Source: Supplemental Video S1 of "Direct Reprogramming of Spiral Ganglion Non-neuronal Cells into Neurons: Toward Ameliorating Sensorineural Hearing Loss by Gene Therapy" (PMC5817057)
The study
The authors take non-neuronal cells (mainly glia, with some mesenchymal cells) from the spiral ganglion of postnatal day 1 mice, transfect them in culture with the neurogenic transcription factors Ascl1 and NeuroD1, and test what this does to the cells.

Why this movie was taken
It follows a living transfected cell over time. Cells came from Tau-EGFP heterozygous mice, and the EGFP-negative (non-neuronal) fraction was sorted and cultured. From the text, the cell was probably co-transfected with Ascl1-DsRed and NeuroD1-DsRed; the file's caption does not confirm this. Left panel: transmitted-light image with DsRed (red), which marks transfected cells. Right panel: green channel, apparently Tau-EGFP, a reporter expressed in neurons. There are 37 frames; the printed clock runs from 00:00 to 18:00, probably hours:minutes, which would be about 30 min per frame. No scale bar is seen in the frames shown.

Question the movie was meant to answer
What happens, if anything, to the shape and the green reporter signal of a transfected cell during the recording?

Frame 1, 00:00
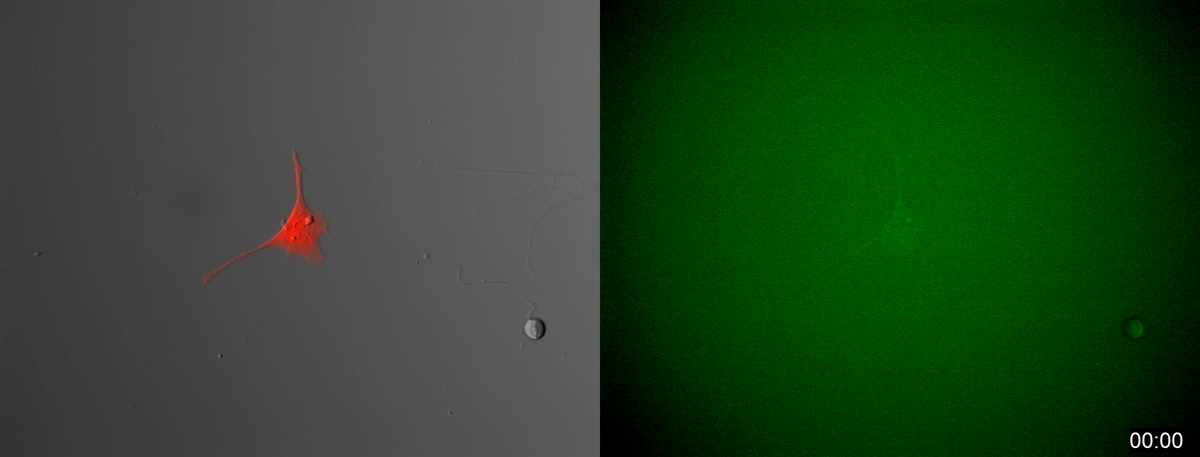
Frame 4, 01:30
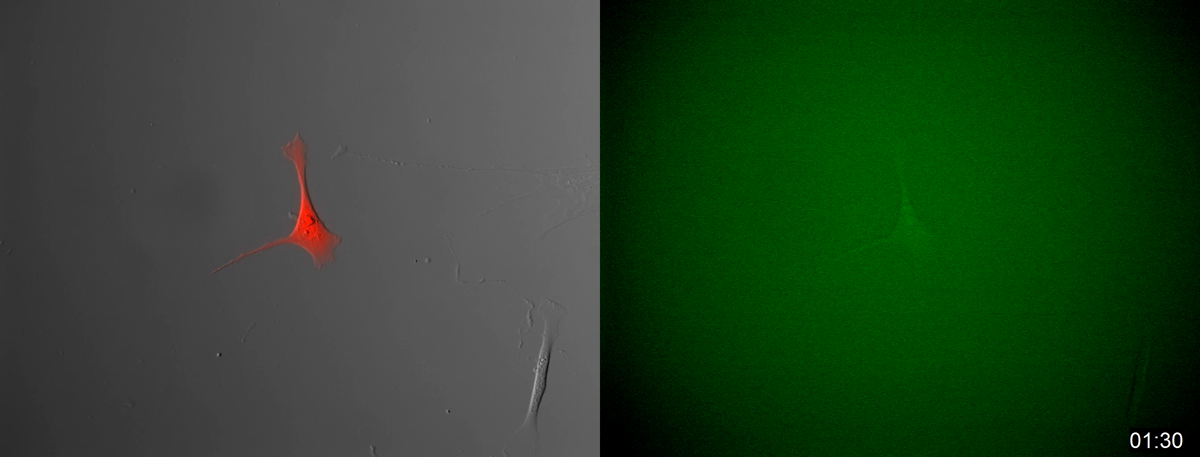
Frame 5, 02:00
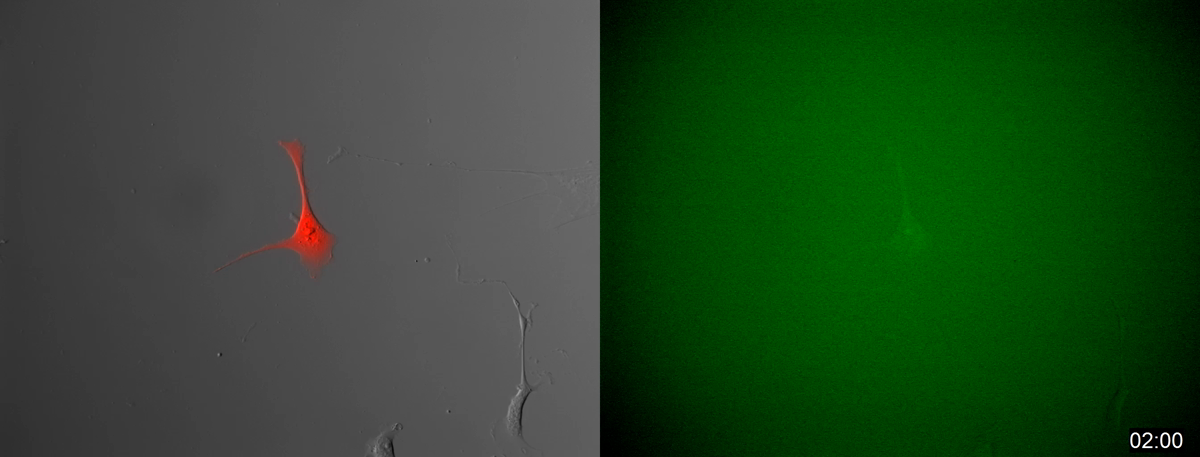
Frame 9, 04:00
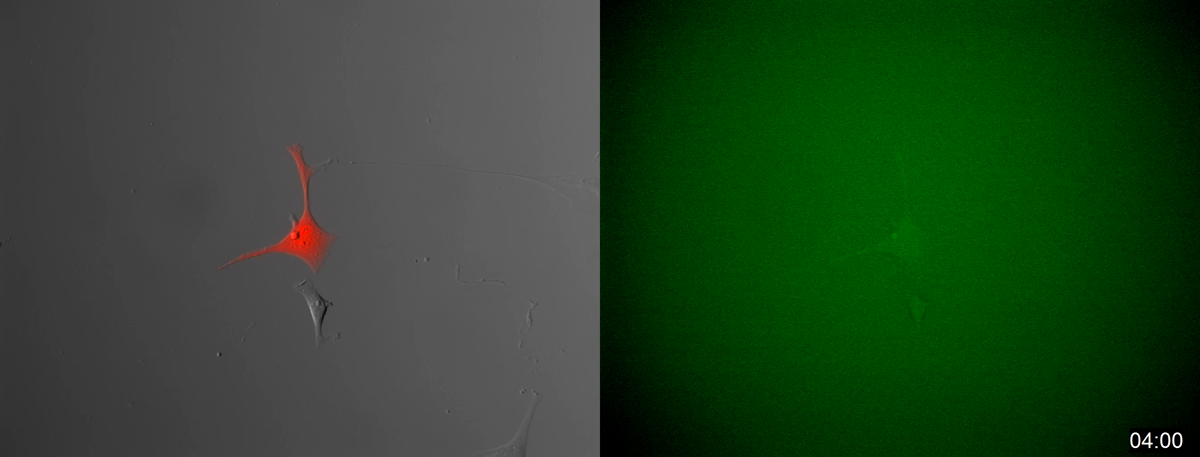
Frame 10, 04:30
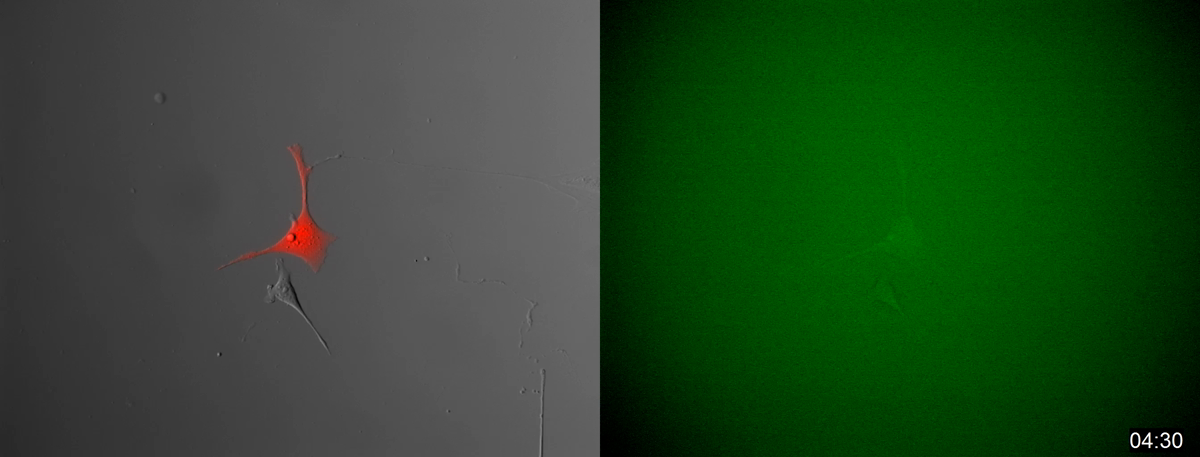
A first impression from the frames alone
Neuron-like shape appears without a net reporter rise: shape and Tau-EGFP are uncoupled in this cell. Seen: the soma becomes clearer in the green channel as it compacts, and the signal follows DsRed-filled cytoplasm into fork, swelling and soma. The earlier measurement found no increase when summed over the cell. DsRed-negative cells give mainly dark-rimmed outlines, even the thick clump at 17:30. Inference: the intensity change is best explained by concentration of pre-existing fluorescence, which may be bleed-through, autofluorescence or weak EGFP present from 00:00. Either morphology precedes reporter activation beyond 18 h, or the shape is not neuronal. A reader looking only at soma brightness could mistake compaction for activation.

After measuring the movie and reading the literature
Cell looks greener because it shrinks
In this one filmed ear cell, the body becomes more than twice as bright in green as it pulls into a small neuron-like shape, but its total green light does not rise, so the video does not by itself show the neuronal reporter being switched up, as its caption says.

What the video cannot test comes first: there is no DsRed-only movie, no raw stack and no stain of this cell. It is 1 cell in 1 movie.

The cell begins flat and three-cornered. Between about 08:00 and 09:00 it pulls into a small body with thin processes, and the body becomes much clearer in green. In 19 of 19 later frames the green peak is above every early frame, yet in 0 of 19 does total green, relative to background, exceed the early maximum. The totals are 140 early and 142 late, while the area halves. An imposed rise of 15-20% would have been detected. Later the peak climbs another 40%, but the bright area shrinks and the light within it stays constant. Packing of light already present explains this best.

Several measurements go the other way. The displayed green-to-red ratio doubles, in dim pixels too. This comes from displayed red halving within about an hour while green stays level. I infer a display or optical cause, but rescaling fits poorly late in the movie. A fixed outline gives +10% relative to background, though none in raw units. Peak times area is not constant. Background fades 16%, so bleaching could hide a gain of about that size.

The green belongs to this cell from the first frame. DsRed-negative objects mostly give bright and dark edges with small net signal, 11 of 17 object-frames negative, though a clump at 18:00 is strongly negative.

The source paper matters here. Its supplement says the cell received Ascl1-DsRed, that filming began 4 days after transfection, and that the cell changed shape 'while upregulating Tau-EGFP expression'. The main text claims only the shape. The published pixels support the shape change and a brighter soma, but not a rise in total green. This does not contradict the paper's end points: sorted Ascl1+NeuroD1 cells carry EGFP after 6-10 days and empty-vector cells are almost dark, and induced cells express Mapt.

The 4-day start also weakens the first reader's view that shape and reporter are uncoupled. Work in fibroblasts could sort Tau-EGFP cells at 5 days, so EGFP may already have been on here. Seen: flat total, rising concentration. Untested: the source of the starting green, the cause of the shape change and the identity of the cell. The nearest paper opened is the source itself. What is left as new is a measured caution about one caption and one cell. Compaction raising local brightness is ordinary.

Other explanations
1. Starting green is DsRed bleed-through or autofluorescence (about 50%). For: net green only in the DsRed-filled cell, pattern r 0.81-0.93 with red; very faint green soma in the Empty-DsRed cell of Fig 4D. Against: EGFP filling the cytoplasm would look alike; Fig 4F DsRed+ controls show little GFP shift. 
2. Starting green is weak Tau-EGFP already on at 00:00 (about 45%). For: filming starts 4 days after Ascl1-DsRed transfection; EGFP+ cells exist at 6-10 days and TauEGFP+ fibroblast-derived cells were sortable at 5 days. Against: only about 15% above background at first. Rivals 1 and 2 may both hold. 
3. Tau-EGFP truly upregulated during the movie, as the caption says, but hidden by bleaching or turnover, or within 10-15% (about 15%). For: caption, 16% background loss, fixed mask +10%, displayed ratio. Against: no rise in total in following apertures or in the raw fixed-mask total; a large gain would need close cancellation. 
4. Focus or lamp drift: less than 5%; background division leaves the total flat. 
5. Stress retraction and not neuronal change: cannot be excluded; no marker, and processes stay motile to 18:00.

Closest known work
Nearest: PMC5817057 (source, opened): same cell; shape change the same; its caption claims Tau-EGFP upregulation without quantification found. New here is only that the whole-cell total in the published video, for 1 cell, does not rise. 
PMC6249511 (passages opened): same laboratory, same reporter and Ascl1-DsRed; says EGFP is upregulated as Mapt is induced; advises EGFP-only and DsRed-only sorting controls; no single-cell time course in passages read. 
PMC6333439 (passages opened): Ascl1 fibroblasts sorted for TauEGFP at 5 and 22 days, not at 48 h; different cell type, no single-cell shape. 
PMC11969255 (passages opened): neuronal shape and Tuj1 appear gradually from about 6 days; fibroblasts, other reporter. 
PMC4509553 and PMC8490772, passages opened: shape and TuJ1 end points, no matching movie. 
PMC4928860 and PMC2829121 were unavailable, so recalled Tau-EGFP work was not tested.

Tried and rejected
Duplicate or spliced frames: none. First measurement script gave no output, rerun. Aperture: flat when following the cell, +10% per background with a fixed mask, 0.98 raw. Dividing by background changes -16% to 0%. Residual background offset inside the fixed mask shifts from -0.06 to +0.21 per pixel, enough to explain much of the fixed-mask gain (inference). Green/red ratio rises, not usable as an EGFP test because displayed red is uncalibrated. Late peak rise without outline loss: tested, explained by a shrinking bright area. My earlier statements that transfection time was not given and that the cell might be co-transfected were wrong or incomplete; corrected by a check. Literature searches found no direct match.

